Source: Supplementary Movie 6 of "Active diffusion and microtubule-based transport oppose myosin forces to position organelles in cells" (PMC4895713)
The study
The authors use live imaging, inhibitors, mutants and a mathematical model to ask how peroxisomes and lipid droplets are distributed and moved in the long hyphal cells of the fungus Ustilago maydis, with some comparison to mammalian COS-7 cells.

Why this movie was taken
It observes microtubules and peroxisomes together in living hyphae. Both carry GFP: GFP-Tub1 (alpha-tubulin) marks microtubules and GFP-SKL marks peroxisomes. They share one channel and are told apart by appearance; labels in the left panel point to compact dark spots as peroxisomes and a thin line as a microtubule. Signal is dark on a light background. No drug treatment or mutation is stated for this movie. There are two side-by-side panels, apparently two separate examples, though the paper does not say so. The printed clock runs from 0 to 26.890, taken as seconds, over 296 frames (about 0.09 s per frame). The scale bar is marked 1, taken as 1 µm.

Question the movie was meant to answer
How do microtubules and peroxisomes behave over time, and how do their positions and any movements relate to each other?

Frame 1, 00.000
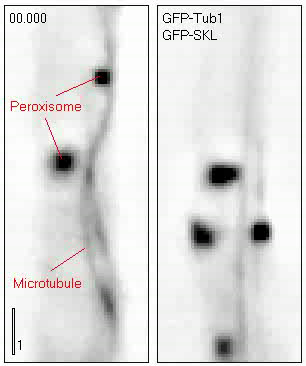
These hyphal cells of Ustilago maydis are long tubes, and their microtubules run lengthwise as tracks for transport. From other work in this fungus, kinesin-3 and dynein carry early endosomes both ways along these tracks, and some peroxisomes travel by hitchhiking on the endosomes. At any moment most peroxisomes are not making long runs; they jiggle by diffusion and the stirring of active cytoplasm, and actin-myosin forces can also shift them. Peroxisomes import GFP-SKL into their matrix and so appear as compact bodies, while GFP-Tub1 is built into the microtubule lattice. The movie can test whether peroxisomes move along microtubules, or whether the two shift together because the microtubule itself bends or slides.

At the start, the microtubule in the left cell is curved rather than taut, which suggests forces along its length, and its uneven, partly split signal probably reflects several overlapping microtubules. One peroxisome lies against it; another sits roughly half a micrometre away. In the right cell, two faint microtubules run nearly straight. One peroxisome lines up with the outer one, another lies beside the inner one near the panel's end, and an elongated body, either one peroxisome or two touching, reaches toward the inner one. Proximity alone cannot show attachment, and one frame cannot reveal motion.

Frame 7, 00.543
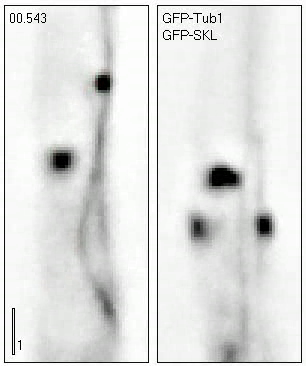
In the left cell, the microtubules bend and shift sideways within half a second. The stretch beyond the attached-looking peroxisome straightens while the bow into the cytoplasm moves about a micrometre along the hypha, and overlapping strands separate, supporting the idea of several microtubules. Growth or shrinkage alone would not reshape existing lattice this way, so motors probably push or slide them; in this fungus dynein is known to bend and move microtubules. The nearby peroxisome stays on its track, shifting only about 0.1 µm lengthwise. The other barely moves as the microtubule swings away, arguing against a stiff link.

In the right cell, the microtubules stay nearly straight while the peroxisome at the outer one creeps about 0.2 µm, much slower than typical motor runs. Two others dim, one mostly within 0.09 s, so they probably moved in depth rather than lost GFP-SKL. The elongated body stays together, leaving open whether it is one peroxisome or two.

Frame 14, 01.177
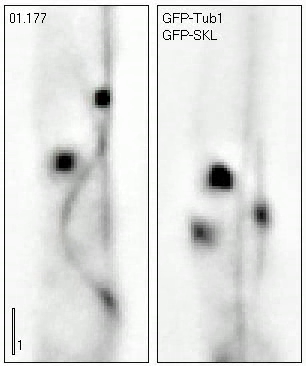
In the left cell, one microtubule appears to slide lengthwise and buckle, probably taking the attached-looking peroxisome with it. The peroxisome moves about 0.3 µm toward the bow in the first 0.36 s (roughly 0.8 µm/s), then stops. The bow widens by a similar amount over the same period, then nearly stops too, while its far end hardly moves. The length gained in the bend roughly matches the peroxisome's shift, as expected if lattice is fed toward a held point. A dense stretch of microtubule shifts the same way, though less clearly, so motor-driven movement along the lattice remains possible. A second microtubule stays straight along the cell edge, so the force is local. The bow approaches the other peroxisome, which shifts under 0.1 µm.

In the right cell, the peroxisome on the outer microtubule moves about 0.2 µm toward that microtubule's visible end, mostly in the last 0.3 s. The end itself holds within about 0.1 µm, so sliding lattice is an unlikely carrier; diffusion or a weak pull would fit. The elongated body becomes compact without releasing a separate piece, consistent with reorientation or two overlapping peroxisomes.

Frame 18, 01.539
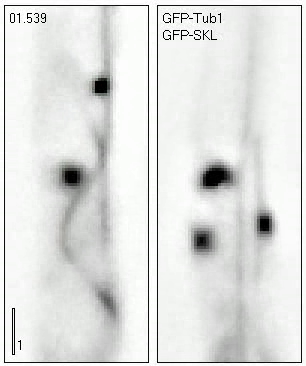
In the left cell, the track-bound peroxisome reverses and parts from the bending microtubule. It holds still for about 0.2 s, then moves roughly 0.26 µm away from the bow in 0.18 s, a speed consistent with motor transport, while the dense stretch of lattice drifts the opposite way. This weakens my earlier idea that sliding lattice carries it; it probably travels on, or is tethered to, the straighter microtubule along the cell edge. The other peroxisome now meets the bow and shifts about 0.35 µm steadily in the same direction as the bow's near limb. A bending microtubule could push or drag it, although shared cytoplasmic flow would look similar.

In the right cell, the peroxisome on the outer microtubule reverses and backs about 0.2 µm away from that microtubule's visible end, mostly after the first 0.1 s, returning most of what it had just gained. The faint microtubule's visible end hardly moves, so sliding lattice is not carrying the organelle; the quick turn fits diffusion or weak opposing pulls. A dim peroxisome sharpens, supporting a change in depth. The compact body elongates again into a notched shape without separating, so one reorienting peroxisome or two touching remain possible.

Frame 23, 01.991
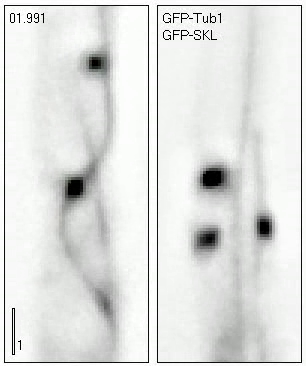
In the left cell, the track-bound peroxisome makes a short burst along the edge microtubule: after a brief pause it covers about 0.4 µm in 0.18 s (roughly 2 µm/s), slows, and stops. That directed speed is within the motor range known in this fungus, so hitchhiking or direct motor pull is plausible. It then dims and drifts slightly inward, so it probably shifts in depth.

Meanwhile the dense lattice stretch and its fork shift the opposite way by about 0.3 µm. The other peroxisome moves with them, about 0.2 µm, and ends sharply focused on the bow's near limb. This strengthens the case that the microtubule pushes or tethers it, though local flow still fits. The edge microtubule now curves into the bow, so it is not a separate, unaffected straight track as I suggested; the bow's far end still holds.

In the right cell, the peroxisome on the outer microtubule nearly stalls, under 0.1 µm. The notched body rounds up again, and its neighbour sharpens and then tilts, while both microtubules stay straight, consistent with random reorientation.

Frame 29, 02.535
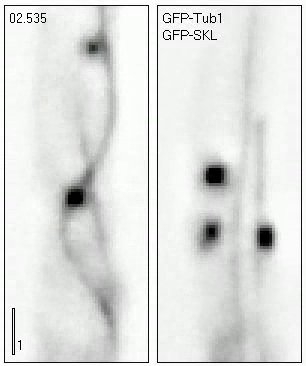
In the left cell, the two peroxisomes part along the hypha. The one at the edge microtubule keeps its heading, covering about 0.2 µm in the first 0.18 s, pausing, then creeping another 0.1 µm as it dims, probably by moving in depth. This stop-and-go fits intermittent motor pull or a lasting tether. The other peroxisome barely moves at first, then slides steadily about 0.15 µm the opposite way over the last 0.3 s, still against the bow. The lattice fork shifts that way too and the edge microtubule bulges outward between them, again consistent with a bending microtubule carrying that peroxisome, though local flow is not excluded.

In the right cell, the peroxisome on the outer microtubule resumes, moving about 0.2 µm, mostly in the later half. That microtubule's visible end meanwhile extends the opposite way by a similar amount, through growth, sliding or better focus, so a simple ride on sliding lattice becomes less likely. The other two only reorient or drift slightly.

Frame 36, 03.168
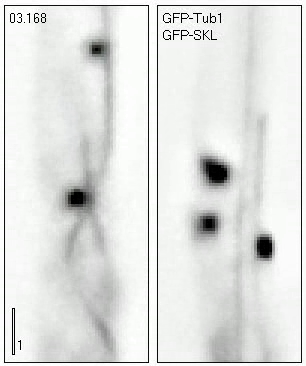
In the left cell, the microtubules move past a peroxisome that largely stays put. The crossing and the dense lattice beyond it shift roughly 0.4 µm along the hypha, while the peroxisome beside the bow wavers by less than 0.1 µm with no clear net displacement. This weakens my idea that the bending microtubule carries it: any contact is probably weak or transient, so the lattice can slip by. The bow's middle fades as its near limb straightens, probably leaving focus rather than breaking, and the edge microtubule loses its bulge, as if bending strain were relaxing. The peroxisome there pauses, arguing against continuous motor pulling.

In the right cell, the peroxisome on the outer microtubule advances about 0.2 µm, mostly between 0.1 and 0.45 s, then nearly stops, while that microtubule's end barely changes. The dimmer neighbour shifts a similar distance the opposite way, so uniform flow cannot explain both. The larger body regains its side lobe, again without separating.

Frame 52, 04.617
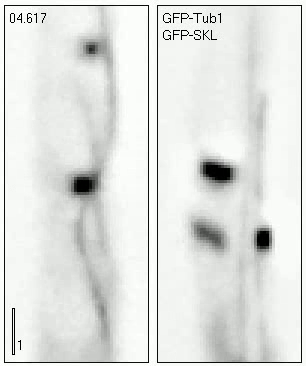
In the left cell, the peroxisome beside the bow and the microtubule crossing now move together, both shifting roughly 0.3 µm toward the edge peroxisome. The peroxisome advances, slips back slightly, then advances again over the last 0.3 s. This revives transient coupling after their apparent slip, though local flow could move both. The bow returns as a continuous, gently curved filament, confirming that it left focus rather than broke. The edge microtubule bulges outward again while its peroxisome hardly travels, so bending here does not carry that organelle along.

In the right cell, the peroxisome on the outer microtubule continues about 0.15 µm, then reverses by about 0.3 µm, fastest just after turning. The microtubule's end extends by about 0.4 µm throughout, in the reverse direction, through growth or sliding. Sliding might explain the return but not the initial advance; weak motor pulls or diffusion fit both. The inner microtubule swings toward the outer one, so this pair also bends. The dim peroxisome stretches into a tilted rod, probably by tipping.

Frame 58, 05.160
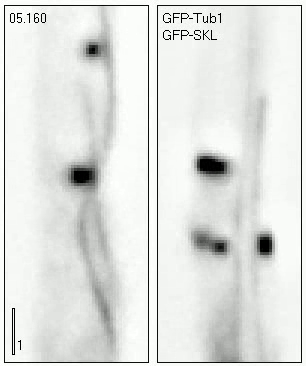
Peroxisomes and microtubules in both cells make small, uneven shifts with no sustained run. In the left cell, the peroxisome by the crossing gains about 0.2 µm toward the edge peroxisome in two steps: roughly half in the first 0.1 s, then, after holding for about 0.2 s, the rest over the last 0.3 s. While it holds it leans about 0.1 µm toward the strands, then swings back. That rhythm suits brief tugs or confined diffusion better than steady transport. The strands beyond it shift toward the cell edge, and the second becomes clearer, supporting separate, movable microtubules. The edge peroxisome stays put.

In the right cell, the outer microtubule's peroxisome turns again, moving about 0.1 µm away from that microtubule's visible end, which holds nearly still, so sliding does not readily explain this step. The inner microtubule swings back from the outer one while the large body drifts about 0.2 µm away from the outer peroxisome, again arguing against one uniform flow. The dim rod resolves into a sharp and a blurred lobe, still joined: either one peroxisome tilted in depth and perhaps constricted, or two touching. No separation is visible.

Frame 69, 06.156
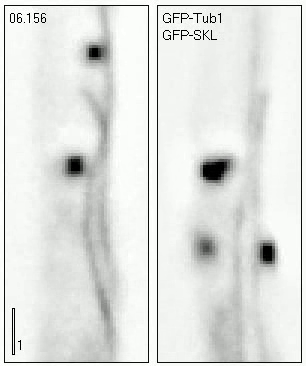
The microtubules in the left cell re-bundle while the nearby peroxisome lets them go. Over the last 0.36 s the edge microtubule loses its bulge and comes against the inner strand, so their fork moves at least 0.5 µm toward the edge peroxisome. That speed fits motors zippering or sliding the lattice, or elastic recoil of a bent microtubule. The peroxisome by the crossing had already moved about 0.2 µm the same way in the first 0.45 s. It then stalls lengthwise and drifts slightly off the strands as the fork advances. Its motion thus precedes the reshaping, arguing for at most transient coupling. The edge peroxisome hardly travels.

In the right cell, the outer peroxisome jitters, then moves about 0.2 µm away from its microtubule's visible end in the last 0.36 s. That end creeps about 0.1 µm the opposite way, again arguing against a ride on sliding lattice. The inner microtubule bends toward the outer one. The dim two-lobed body becomes one blurred spot, consistent with a single peroxisome tipping in depth, though two overlapping remain possible.

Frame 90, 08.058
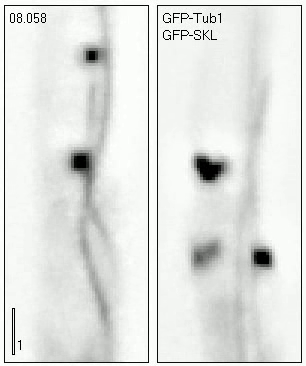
The left cell's microtubules separate and re-bundle like a sliding zipper while both peroxisomes stay almost in place. A branch leaning into the cytoplasm swings alongside the edge microtubule, and their junction retreats roughly 0.7 µm toward the crossing peroxisome; it zips shut again for about 0.1 to 0.2 s near 7.6 s, then reopens, so these contacts are quickly reversible. On the junction's other side, two strands merge by 7.1 to 7.4 s, then splay into a sharp fork in the last 0.6 s. Motors probably slide or push crosslinked strands, with elastic recoil contributing. The crossing peroxisome backs up about 0.1 µm, then returns about 0.2 µm and settles against the bundle, far less than the junction travels. That suggests loose contact rather than firm carriage.

In the right cell, the outer peroxisome moves about 0.15 µm toward its microtubule's visible end, pauses, then retreats nearly 0.3 µm as that end extends about 0.25 µm oppositely. This again argues against riding sliding lattice; such reversals fit diffusion or brief opposing tugs. The inner microtubule leans in until it appears to join the outer one. Both two-lobed bodies change shape without separating, consistent with tumbling.

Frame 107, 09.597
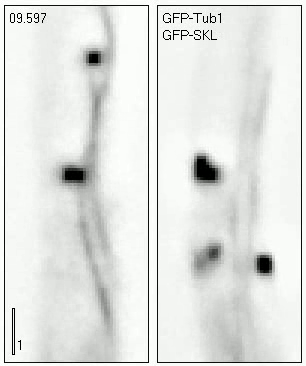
In the left cell, the bundled stretch of microtubules shifts along the hypha like a travelling zipper. The free branch closes onto the edge microtubule, and their fork advances roughly 1 µm toward the edge peroxisome, mostly between 8.3 and 9.05 s, then nearly holds. Over the same period the strands on the far side of the crossing peroxisome unzip back to it. Bundling on one side is thus matched by splaying on the other, suggesting that crosslinks or motors remake contacts as strands bend, without requiring the lattice to slide as far. The crossing peroxisome moves the opposite way to the fork, about 0.2 µm as the strands zip and a little more at the end, while drifting off the bundle. This again argues against firm carriage. The edge peroxisome barely shifts.

In the right cell, the inner microtubule parts from the outer one again. The large body stretches toward it with a narrow neck, then becomes compact without dividing, so reorientation or brief tugging remains possible. The outer peroxisome makes only a 0.15 µm net retreat, while its microtubule's visible end keeps extending, by about 0.25 µm at 0.15 to 0.2 µm/s. That modest, continuing pace is what plus-end growth would give, so the lattice need not be sliding.

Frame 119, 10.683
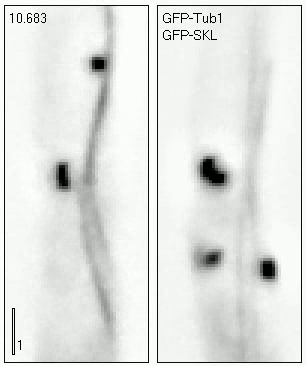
The crossing peroxisome in the left cell turns and comes away from the microtubule bundle, which shows that their contact is releasable. It starts as a short rod lying across the hypha with its inner end against the bundle. Mostly between 9.8 and 10.3 s it swings through a near-right angle, and a clear gap opens as it retreats about 0.25 µm into the cytoplasm. The pivot could reflect a last tether at one end or nudging by the bundle, with diffusion finishing the separation. Meanwhile the bundle keeps zipping onto the edge microtubule, and their fork closes almost to the edge peroxisome, which travels under 0.2 µm lengthwise and away from the fork. The peroxisome therefore does not follow the zipper.

In the right cell, the inner microtubule leans back to the outer one while the large body shows two lobes and a notch again, without dividing. The edge peroxisome and the right cell's outer peroxisome each step about 0.1 µm in the last 0.2 s, while the newly freed one beside the bundle hardly moves, so these are small local steps rather than a shift of the whole field.

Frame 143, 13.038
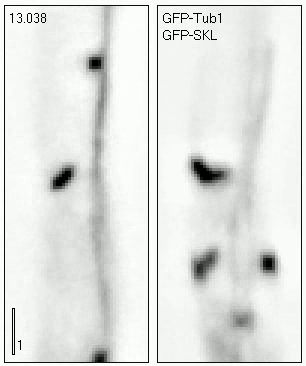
A peroxisome in the right cell makes what looks like the clearest directed run so far. It enters from the hypha beyond the panel by about 12.3 s, then covers at least 0.5 µm in 0.36 s (about 1.5 µm/s) and about 0.3 µm in the next 0.36 s. Its path is oblique: it enters nearer the outer strand and crosses about 0.3 µm sideways to the faint inner microtubule's line. The speed fits motor transport, perhaps by hitchhiking on an unlabelled endosome, on a curved strand or while changing track; which microtubule it used is not resolved. Neighbouring peroxisomes do not share the advance, so bulk flow is unlikely. It dims on the way, probably from a depth change. The outer microtubule's visible end meanwhile extends about 0.45 µm at roughly 0.2 µm/s, compatible with brisk plus-end growth. The large body narrows to a thin neck and the dim one stretches into a rod, but neither divides.

In the left cell, the bowed bundle relaxes toward the edge, mostly after 12.3 s, and its splayed strands draw together. The crossing peroxisome is left behind, turning obliquely in place as the gap widens by about 0.3 µm, which confirms its release. The edge peroxisome stays put, while another sharpens beside the bundle's far end.

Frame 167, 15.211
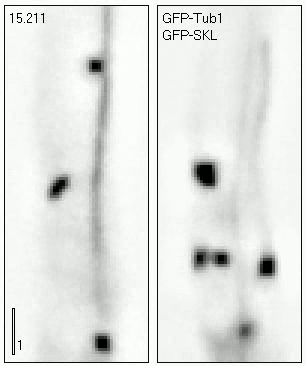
The directed run in the right cell ends, so motor engagement there was brief. The incoming peroxisome gains only about 0.2 µm more by 13.8 s, then drifts back roughly 0.4 µm along the same faint microtubule line by the end. That return, under 0.3 µm/s, is too slow for its earlier run and fits loss of the motor or hitchhiking link followed by diffusion, or weak opposing pulls.

The outer microtubule's visible end, which had been extending steadily, backs up about 0.4 µm between 13.6 and 14.5 s (about 0.5 µm/s) while the stretch below it swings toward the cell edge. It then turns and regains that length by 15.2 s at a similar speed. Depolymerisation could explain the retreat, but the equally fast return and the bending favour lattice sliding to and fro. The peroxisome beside it moves under 0.1 µm and is not carried.

The dim body contracts, then opens into two sharp lobes about 0.45 µm apart, joined by a weak bridge: two touching peroxisomes or one constricted one, but not completed fission. The large body rounds up.

In the left cell, the released peroxisome pivots and moves about 0.2 µm without rejoining the nearly straight bundle. The third peroxisome creeps inward roughly 0.4 µm until 14.1 s, then shifts back onto the microtubule's line, so its advance looks loosely guided.

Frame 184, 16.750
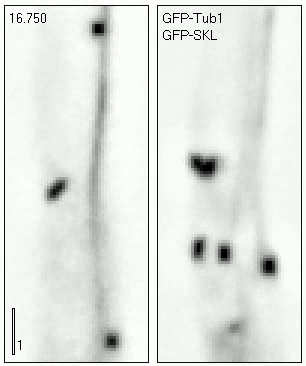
A peroxisome in the left cell makes an abrupt run along the edge microtubule, the kind of motion expected when a motor, or a hitchhiking link to a moving endosome, briefly engages. For about 1 s it only wavers by 0.1 µm. It then covers roughly 0.6 µm between 16.2 and 16.5 s (at least 2 µm/s) and slows sharply. The dense lattice beside it does not advance with it and the released peroxisome stays in place, arguing against sliding microtubules or bulk flow. The peroxisome at the bundle's other end mainly shifts outward by about 0.2 µm.

In the right cell, the bridge between the two lobes disappears and they separate to nearly 0.6 µm. This favours two peroxisomes parting, although late fission is not excluded. The outer microtubule's visible end keeps extending at about 0.55 µm/s, covering at least 0.6 µm before it leaves the panel by about 16.3 s. That is three to four times its average pace before the retreat and well above reported fungal polymerisation, about 0.1 µm/s [PMC4502552], favouring sliding of the lattice, though refocusing remains possible. Its peroxisome hardly moves, so it is not carried by any sliding lattice.

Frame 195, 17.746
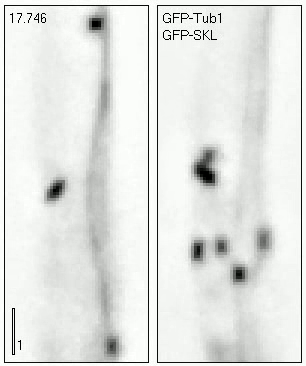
A peroxisome in the right cell re-engages transport, making a clearer run than its first. Probably the earlier arrival that had drifted back, it barely moves for 0.18 s. It then covers about 1.1 µm along the inner microtubule's line, speeding up from about 1 µm/s to nearly 2 µm/s before slowing in the last 0.18 s. This fits motor pull, direct or by hitchhiking, and repeated attachment and release.

The outer peroxisome advances about 0.55 µm the same way, starting earlier and moving more slowly (about 0.7 µm/s), then almost stops. The two peroxisomes between them hardly travel, arguing against bulk flow; sliding of the faint outer microtubule cannot be excluded. A faint curved strand now links the two movers' positions, so their tracks may converge. The large body opens like a hinge without dividing, again consistent with two touching peroxisomes or one bent one.

In the left cell, the microtubule bundle bows and splays into strands. The released peroxisome stays put and those at either end shift only about 0.1 µm, so bending again carries little.

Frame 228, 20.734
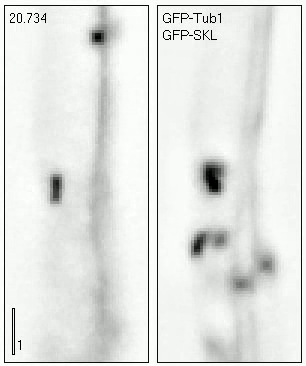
Peroxisomes in the right cell lose directed transport and switch to short reversals. The inner runner advances another 0.25 µm by 18.7 s, backs up about 0.6 µm by 20.0 s, then rebounds by less than half that while blurring and turning sideways. Meanwhile the outer peroxisome creeps back about 0.5 µm in the reverse direction, even while the runner still advances, arguing against bulk flow. At roughly 0.2 µm/s, its return fits drift or weak opposing pulls. The two lobes that had parted regain a bridge, so that gap was not evidence of fission: they are probably neighbours making contact, or a body with an undetectably thin link. The large body folds and reopens undivided.

In the left cell, a second peroxisome enters from the hypha beyond the panel at about 18.3 s and comes to lie against the edge peroxisome. The touching pair then moves back together by about 0.35 µm between 18.6 and 19.8 s, before resolving into two spots nearly 0.4 µm apart; the newcomer blurs and the edge peroxisome drifts slightly further. Separate arrival and later parting favour passing contact over division, and the shared step suggests brief adhesion or a common push. The bundle's bow relaxes toward the edge while the released peroxisome merely pivots, again uncoupled.

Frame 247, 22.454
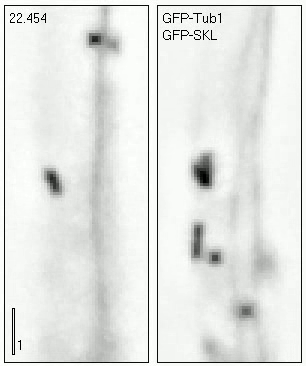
The inner runner in the right cell keeps backing away from the site where its run ended. It covers about 0.6 µm in 1.7 s, mostly in three steps of roughly 0.2 µm separated by slight slips backward. Its path follows the inner microtubule's line, so brief, weak motor pulls or hitchhiking are plausible, but at about 0.35 µm/s net, guided diffusion remains possible. The outer peroxisome blurs without comparable travel, arguing against bulk flow.

The two bridged lobes separate again and slide past each other: one stretches lengthwise into a rod while the other shifts about 0.35 µm, mostly at 21.5 to 21.9 s. This favours two neighbouring peroxisomes over one dividing body. The large body swings out a thin, dim arm toward the microtubules, then folds it back by 22.2 s without dividing.

In the left cell, the bundle stays nearly straight and the released peroxisome pivots without rejoining it. The edge peroxisome's blurred neighbour refocuses beside it, supporting separate bodies in contact.

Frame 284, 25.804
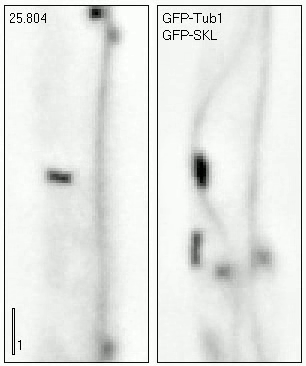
The inner microtubule in the right cell buckles deeply and brings the track to a peroxisome that hardly travels. Between about 22.5 and 23.9 s, it peels from the outer microtubule and bows about 1 µm into the cytoplasm, while the outer microtubule stays nearly straight. The bowing limb is blurred until about 23.4 s and then sharpens, so part of its movement is in depth and its true speed is uncertain. A local motor probably slides lattice lengthwise against resistance, forcing it to bow. The bow meets the large peroxisomal body, which becomes narrower and aligns along it, with microtubule visible on both sides. That suggests contact, though overlap in depth could look similar.

The inner runner creeps back about 0.2 µm until 24.1 s, then covers at least 0.5 µm in 0.63 s and leaves the panel by the end. This faster phase fits re-engaged motor pull better than my earlier option of guided diffusion alone. The rod and its small neighbour touch, then separate again, supporting transient contact.

In the left cell, the edge peroxisome creeps roughly 0.6 µm onward, outpacing its neighbour, so they are separate bodies. The released peroxisome only pivots crosswise, still off the bundle.

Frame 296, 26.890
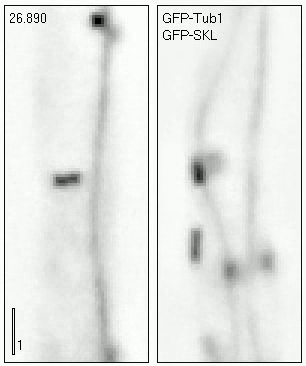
The movie closes with a peroxisome and its microtubule still meeting by small local movements, with no new long run. In the right cell, the sharp part of the large peroxisomal body stays on the bowed microtubule while a dim lobe unfolds from about 26.2 s toward the outer microtubule, ending roughly 0.4 µm away but still joined. Two touching peroxisomes, or one body hinging in depth, would fit; division is not shown. The bow persists, but its upper limb peels off the outer microtubule by about 0.3 µm, so strain is probably redistributing. The rod's small neighbour shifts about 0.15 µm onto the bow's lower limb, perhaps a chance encounter.

In the left cell, the bundle bows inward while the released peroxisome pivots and drifts about 0.2 µm toward it, roughly halving their gap without rejoining. The edge peroxisome reverses about 0.15 µm, mostly in the last 0.2 s. Overall, brief engagements punctuate mostly local wandering, and bending microtubules rarely carry peroxisomes with them.

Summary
Microtubules in these *Ustilago maydis* hyphae form flexible lengthwise tracks that peroxisomes engage only briefly. In the left cell, several strands bow, splay and re-bundle from 0.5 s onward, and their junction shifts by up to 1 µm (8.3–9.05 s), probably through motor forces, crosslinking and elastic recoil. The peroxisome at the crossing sometimes moves with them, then separates at 9.8–10.3 s and mostly pivots in the cytoplasm. The edge peroxisome makes short bursts of about 2 µm/s (1.5–2.0 and 16.2–16.5 s). In the right cell, a peroxisome enters at about 12.3 s, crossing obliquely to the inner microtubule's line, drifts back, runs again about 1.1 µm (16.8–17.7 s), then retreats. The outer microtubule's visible end extends about 2 µm (1.7–13.6 s). The inner one bows about 1 µm to meet a nearly stationary peroxisomal body (22.5–23.9 s). From other work, kinesin-3 and dynein move early endosomes that peroxisomes can hitchhike on, while most peroxisomes move randomly, stirred by endosome traffic [PMC5176036]; neither motors nor endosomes are labelled here.

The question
The movie answers this partly. It clearly shows that microtubules bend and re-bundle while peroxisomes mostly wander locally, turn or make brief runs. Proximity does not ensure co-movement: the left-cell junction shifts while peroxisomes lag (7.1–9.6 s), one peroxisome separates from the bundle (9.8–13.0 s), and the right-cell bow swings toward a body that barely travels (22.5–23.9 s). The outer microtubule's peroxisome also ignores large movements of that microtubule's end (13.6–16.3 s). Occasional co-movement (1.2–2.5 and 3.2–4.6 s) suggests transient coupling, although local flow could look similar. Fast runs on or near microtubules (12.3–13.0 and 16.2–17.7 s) fit motor transport. The movie cannot identify motors or hitchhiking, prove contact in depth, or separate passive diffusion from active stirring.

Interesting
First, strands zip together on one side of the left-cell crossing while unzipping on the other (8.3–9.05 s). Crosslinkers or motors may remake contacts without equal lattice sliding. I am confident of the re-bundling, less so of its cause; bleached lattice marks in dynein and crosslinker mutants would test it.

Second, the right cell's outer microtubule end changes behaviour. It extends at a mean of about 0.15 µm/s until 13.6 s, compatible with brisk plus-end growth (EB1 comets in a related study of a fungus averaged 0.09 ± 0.04 µm/s, described as similar to other fungi [PMC4502552]). It then backs up 0.4 µm by 14.5 s and re-extends at about 0.55 µm/s until it leaves the panel near 16.3 s. The fast reversal suggests sliding, with moderate-to-low confidence because shrinkage could explain the retreat and refocusing could mimic both steps. A plus-end marker, lattice bleaching and fast z-stacks would separate these.

Third, lobed peroxisomal bodies repeatedly hinge, join and part (13.0–16.75 and 20.7–25.8 s), and in the left cell a newcomer touches the edge peroxisome, moves back with it and parts again (18.3–19.8 s). Transient contacts between neighbours seem likelier than fission, with moderate confidence for the smaller pair; the large body never separates. Matrix and membrane markers, photoactivation of one lobe, and fission mutants would show whether the lobes share contents.

